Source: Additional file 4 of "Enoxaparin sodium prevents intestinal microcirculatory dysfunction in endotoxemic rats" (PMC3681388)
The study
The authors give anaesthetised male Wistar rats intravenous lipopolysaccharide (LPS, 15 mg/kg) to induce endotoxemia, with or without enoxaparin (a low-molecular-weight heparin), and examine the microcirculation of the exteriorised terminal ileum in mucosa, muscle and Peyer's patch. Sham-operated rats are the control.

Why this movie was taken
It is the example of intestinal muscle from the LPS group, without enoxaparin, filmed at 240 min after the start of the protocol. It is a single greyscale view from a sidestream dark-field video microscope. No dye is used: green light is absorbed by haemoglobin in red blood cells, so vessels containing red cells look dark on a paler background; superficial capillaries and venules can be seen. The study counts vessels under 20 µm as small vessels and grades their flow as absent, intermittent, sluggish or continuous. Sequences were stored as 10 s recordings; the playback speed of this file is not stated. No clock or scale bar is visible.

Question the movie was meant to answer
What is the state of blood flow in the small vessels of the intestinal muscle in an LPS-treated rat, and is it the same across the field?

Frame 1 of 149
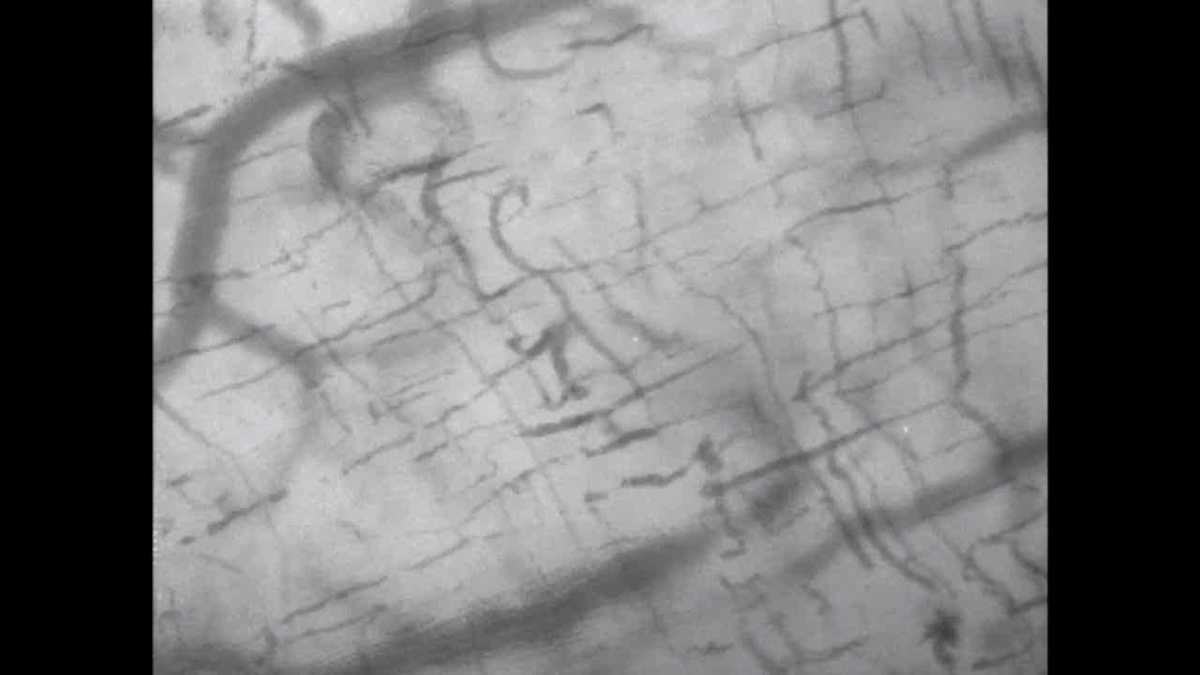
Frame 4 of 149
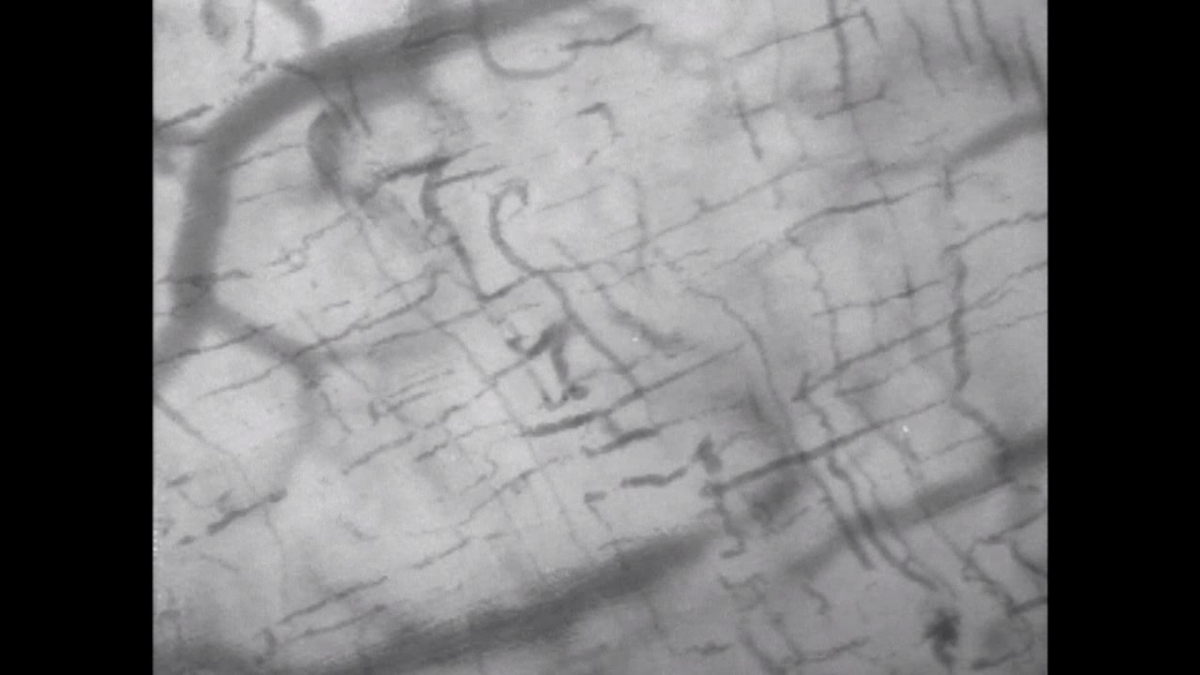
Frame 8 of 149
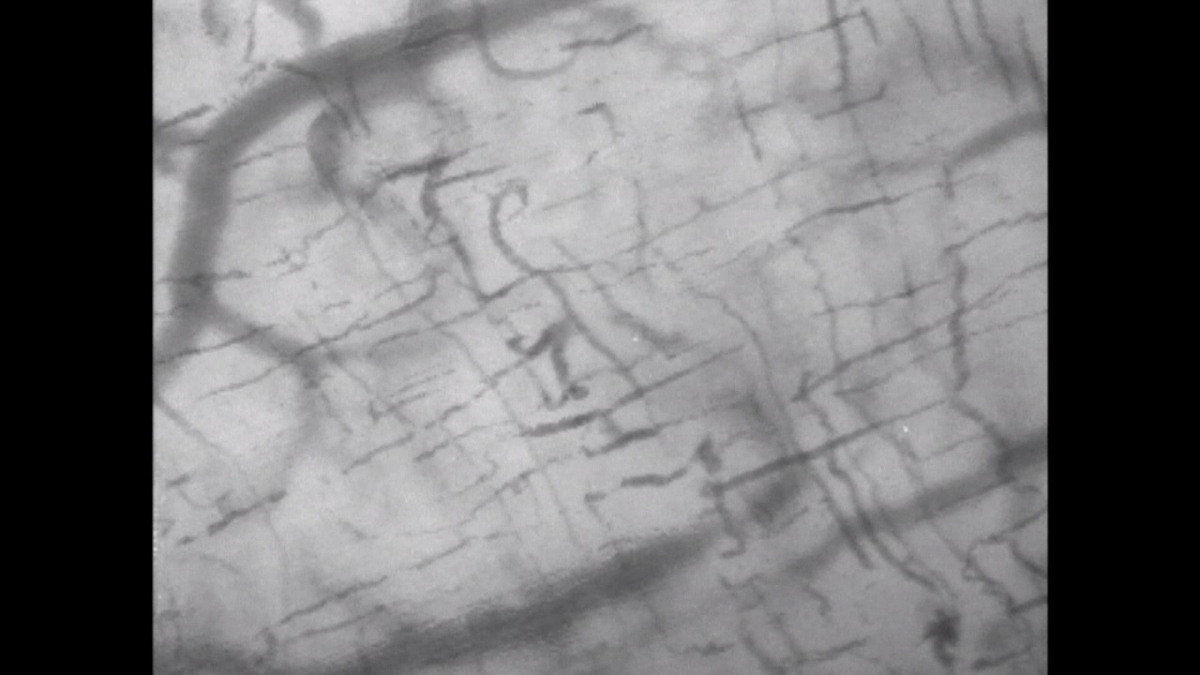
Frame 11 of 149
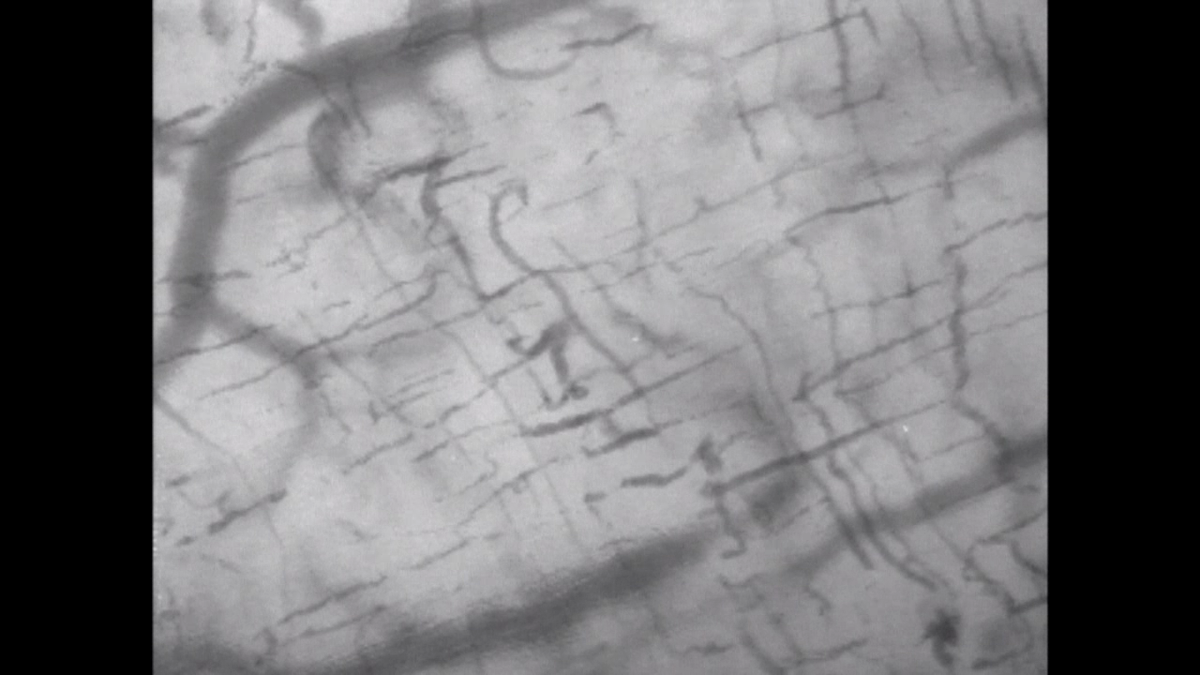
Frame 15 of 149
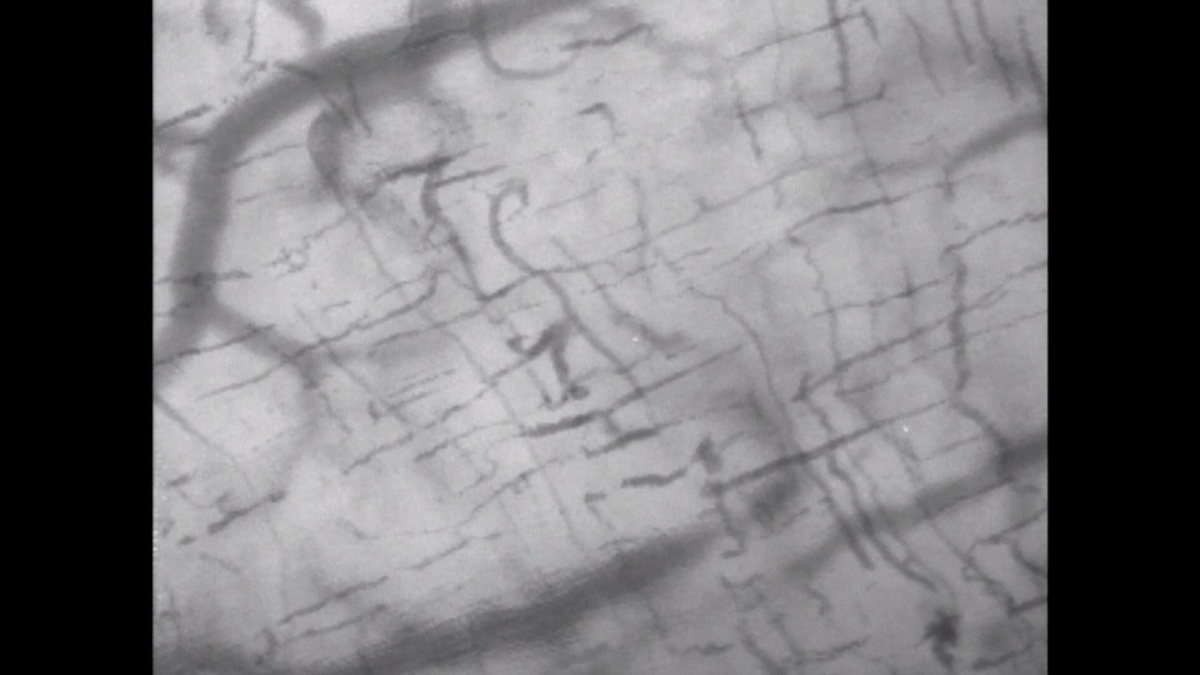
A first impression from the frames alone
Stalled columns do not visibly wobble, although a nearby capillary is pushed back and forth by a rhythm of about 15 frames. The frames show the creeping train slipping back and recovering repeatedly, while nearby broken columns keep their ends and spacing to the last frame. A capillary open at both ends but lacking a net pressure difference should still rock slightly if the same pressure oscillation reached it. Absence of rocking therefore suggests columns that are mechanically held, by plugging, cell adhesion or closure at both ends, or isolated from the oscillation by a closed feeder. It is a possible way to separate blocked capillaries from merely unpressurised ones in unlabelled video. Video compression can freeze very small movements, so this needs the raw recording.

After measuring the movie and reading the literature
Stalled blood columns stay still beside rocking capillary
In one film of gut muscle from an endotoxin-treated rat, one slow capillary rocks about once every 15 frames while 28 stalled vessel pieces nearby do not move measurably, but another slowly drifting capillary shows no clear rocking either, so stillness does not prove that the stalled cells are stuck.

What cannot be settled comes first. No pressure, vessel connection or plug was measured, no other movie is a fair control, and the rocking rests on one capillary in one animal.

The first reader saw correctly. One thin capillary below the tortuous vessels carries red cells forward 78 pixels, with repeated slips backward. Its movement has a rhythm of 15 frames and an amplitude of about 3 pixels by one tracker, 2 to 3 by others. The whole field shares the rhythm weakly, with about 0.15 pixel of shift. If 149 frames span the stated 10 seconds, this is about once a second, which suits breathing; that link is inferred.

Near the trunk, none of 28 stalled vessel pieces rocked by more than 0.25 pixel. The negative is a real one for large motion: in 13 clean columns an injected 0.25 pixel was recovered in all 13, and 1 pixel survived even harsh re-encoding in 92%. It is not proof of perfect stillness. Twelve of 210 pieces in the field, one of them near the trunk, exceed three times their noise at 0.05 to 0.21 pixel. Leftover tissue motion may explain them, but rocking that small is not excluded.

The deduction that the columns are held or sealed off is the weak part. A column rocks only if the pressures at its two ends swing differently. Ends that swing together leave it still without any plug. The movie offers one counterexample: a second slow capillary moves cells steadily at 0.38 pixel per frame, so it is not held, yet its main train shows 0.24 pixel, no more than noise, in a test that recovers an injected 0.5 pixel. Its second train gave 0.6 pixel over a shorter stretch, barely above noise, so weak rocking there is possible. This is enough to make the deduction unsafe, not to refute it.

The rhythm's intensity change is strongest where the rocking capillary meets a deep vessel, 0.72 against 0.30 at other periods, and absent at the trunk, 0.29 against 0.28. I prefer local entry from a large vessel, but the same deep vessel is almost silent elsewhere (0.27 against 0.24), which counts against a general swing in it.

The source paper uses this field to illustrate microthrombosis and assigns absent flow to it; held columns remain nearly as likely as my reading. Stopped beside flowing capillaries are known in sepsis (PMC4634189). What is left as new is the measured contrast in rocking, in one field; no paper found in eight searches used it. Raw video with recorded breathing and a brief change in venous pressure would test it.

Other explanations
1. Columns mechanically held (microthrombus, adhesion, aggregation). For: the paper puts its microthrombosis arrow on this trunk; 0 of 28 pieces rock above 0.25 px. Against as a deduction: stillness is also expected without an oscillating pressure difference, and B (n = 1) is open without clear rocking. About 40%; may coexist with the best explanation.
2. Compression hides the rocking. Motion like the rocking vessel's (2-3 px) would survive; even the very harsh setting kept 1 px in 92%. The file's real encoding history is unknown. Under 5% for 1 px or more; open below about 0.25 px.
3. The rocking is tissue motion or defocus. Tissue amplitude is about 0.08 px, some 25-40 times less. Under 3%.
4. Probe contact varying with breathing squeezes one vessel. Not excluded; about 10%.

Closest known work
Nearest: PMC4634189 (opened, passages read): septic rat skeletal muscle, stopped-flow capillaries (cells arrested 30 s) beside fast ones. Same coexistence; different muscle, no rocking test in the passages read. Left as new: only the measured contrast in axial rocking, in one field.
PMC3681388 (source, opened): same field and arrest, called microthrombosis; no rocking analysis found.
PMC3750825 (opened, passages read): argues that venous pressure can govern capillary flow in sepsis; patients, no cyclic rocking in the passages read.
PMC3224481, PMC8754422, PMC8962364 (abstracts only): stopped capillaries in sepsis, or brain capillary stalls attributed to plugging or adhesion; no rocking criterion in the abstracts.

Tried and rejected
Whole-field drift or defocus as the cause of rocking. Compression freezing of large motion. Forced-endpoint tracking of B (0.30 px) jumped to another train at about frame 112 and was replaced. First injection run printed nothing, redone on a crop. Left-edge vessel A shows period-15 brightness (0.69 against 0.06-0.27), but its cells were not tracked. A 3.34-frame rhythm is localised along a few vessels and near the tortuous vessels; it might be an aliased pulse, but the true frame rate is unknown. Vessel C gave no readable cell motion. S6 as a control was weak.

